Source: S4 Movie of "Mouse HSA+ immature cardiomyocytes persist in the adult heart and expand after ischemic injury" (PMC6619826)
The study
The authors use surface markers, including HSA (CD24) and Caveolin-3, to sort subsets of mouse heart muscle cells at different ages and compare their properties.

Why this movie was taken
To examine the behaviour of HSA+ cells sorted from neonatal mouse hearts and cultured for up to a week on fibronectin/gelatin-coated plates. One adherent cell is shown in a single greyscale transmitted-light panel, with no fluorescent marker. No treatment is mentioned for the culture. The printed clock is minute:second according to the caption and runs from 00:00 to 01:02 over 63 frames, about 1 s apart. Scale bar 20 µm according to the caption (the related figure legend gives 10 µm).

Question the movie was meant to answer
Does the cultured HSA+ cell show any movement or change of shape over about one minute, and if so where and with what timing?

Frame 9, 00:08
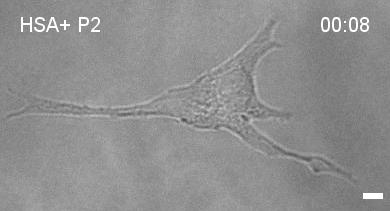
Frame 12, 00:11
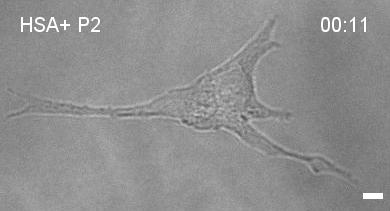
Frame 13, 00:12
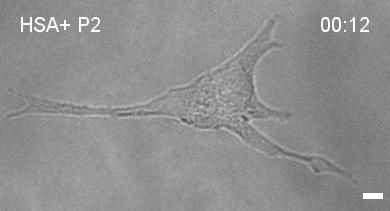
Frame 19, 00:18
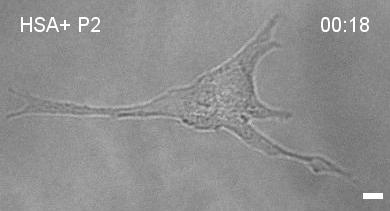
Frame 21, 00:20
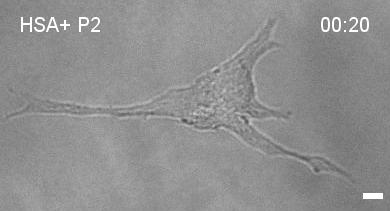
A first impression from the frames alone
An isolated HSA+ cell contracts repeatedly on its own while its long-arm tips stay anchored. Frames: the same converging deformation recurs in ten samples (00:05, 00:10, 00:11, 00:18, 00:20, 00:27, 00:29, 00:33, 00:35, 00:56). The forked-arm base moves into the body, the concave edge and opposite arm root move the other way, and the free margin bulges. Each time the cell recovers by the sample after the last shortened one, and the long-arm tips hold. Established: spontaneous reversible shortening is typical of neonatal cardiomyocytes. Inference: with no neighbour touching it in the field, this branched HSA+ cell probably paces itself and has a working contractile apparatus. Its visible shortening of about 2% may understate its force, because the arms tether it.

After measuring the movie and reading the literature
A lone newborn heart cell beats in place
A single immature mouse heart muscle cell in a dish is caught pulling inward in ten of 63 one-second snapshots while the ends of its two long arms barely move; this is the beating that the source paper itself reports.

The cell beats, and the paper says so. What cannot be tested here comes first: no calcium signal, myosin block, force measurement or faster recording exists for this cell.

In ten of 63 one-second samples the body draws inward and then recovers. The frames match the first reader's list at thresholds of 2-4 SD, nine pass at higher ones, and the next frame is far below. The weak one, frame 21, coincides with a separate disturbance; fitted apart from it, its contraction is of normal size. The neck of the left arm moves about 1 px towards the body, the opposite root moves back towards it, and the lower margin bulges 0.8 px. Control frames show almost no flow. The inner segment shortens by 1.3%, a little less than the 2% first stated. The long-arm tips move about 0.1 px or less, and an injected 0.4 px shift was recovered there, so anchoring in this cell is measured. One detail fails: on the right only the arm's root moves, not the arm itself.

Artefacts do not explain the ten events. No frames are duplicated, clean background patches do not move, and brightness is steady in the event frames. From frame 21 the image also shifts slightly and the whole field brightens, both fading over about 40 s. That is probably optical, though its uneven pattern leaves a slow change in resting length possible.

Repeated deformation appears in two of two other beating movies: 9 of 50 frames in the P4 cell and 21 peaks in the E15.5 cell. Anchored tips do not clearly repeat: two of three tip windows in the P4 cell move, perhaps because they include arm shaft. I therefore claim anchoring for this cell only. No non-beating control movie exists.

Spontaneous beating is the explanation. Self-pacing is inferred from the lack of a visible neighbour. This cell's muscle identity is also inferred: 28.7% of sorted HSA+ cells were in the troponin-negative gate, although the twitching itself speaks for muscle. Hidden force is speculation. Rate and rhythm cannot be read at 1 Hz; published single mouse cells average about 1.1 s between beats.

The paper states that all adherent P2 and P4 cells contracted, and Fig 4F shows this cell as P2. The S3 and S4 files are swapped. The text's '1:30 to 1:40' is a limiting-dilution frequency. Branched beating mouse cardiomyocytes are also described elsewhere. What remains new is a measurement of a reported behaviour.

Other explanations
Stage drift or vibration: about 1%. It would carry the tips and background; clean background patches move 0.00-0.06 px and tips about 0.1 px or less, against about 1 px at the neck. Focus or illumination flicker: about 1% for the ten events, since background brightness deviates by at most 0.021 grey levels. It is the likely cause (about 85%) of the separate step at frame 21; against that, the step's displacement is uneven (neck left 0.63 px, root right 0.42 px), so a slow change in resting length is not excluded. Non-muscle twitch: about 1%; it would not give ten repeats of one convergent form with recovery by the next sample after each run. Pulling by an unseen neighbour: under 1%; the tips hold and movement centres on the body. Irregular rhythm from the 20 event-free samples at 00:36-00:55: not shown, P = 0.16 for random placement.

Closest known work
Nearest: PMC6619826, the source (opened by passages and figures): same cell, same conclusion; all that is left is the size and map of the shortening and the file swap. PMC8178324 (opened by passages): single dispersed mouse primary cardiomyocytes beat spontaneously, mean interval 1.11 +/- 1.17 s in 73 cells; differs in being unsorted and timed. PMC9313223 (review, opened by passages): branched, atypically shaped mouse cardiomyocytes beat spontaneously; differs in being mostly multinucleate, with ordered sarcomeres, not HSA-sorted. PMC3357596 (opened by passages): neonatal rat cardiomyocytes with traction force on gels; differs in species and in measuring force. PMC9541716 (opened by passages): beating variability and blebbistatin in murine cultures, not isolated cells.

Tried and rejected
Duplicate or spliced frames: none identical. Drift: rejected. My first background window showed 0.10-0.15 px event movement; it touched the left arm, and clean windows gave 0.00-0.06 px. Focus flicker for the ten events: rejected. Step at frame 21 as biology: not favoured. Long pause or burst rhythm: not significant, P = 0.16. Tip anchoring as a general feature: not supported, since 2 of 3 P4 tip windows moved. Beat rate from '1:30-1:40': it is a limiting dilution. S2 beat period: peaks recur about every 28 frames, about 84 s by its 3 s clock; left open, as that clock may be wrong.

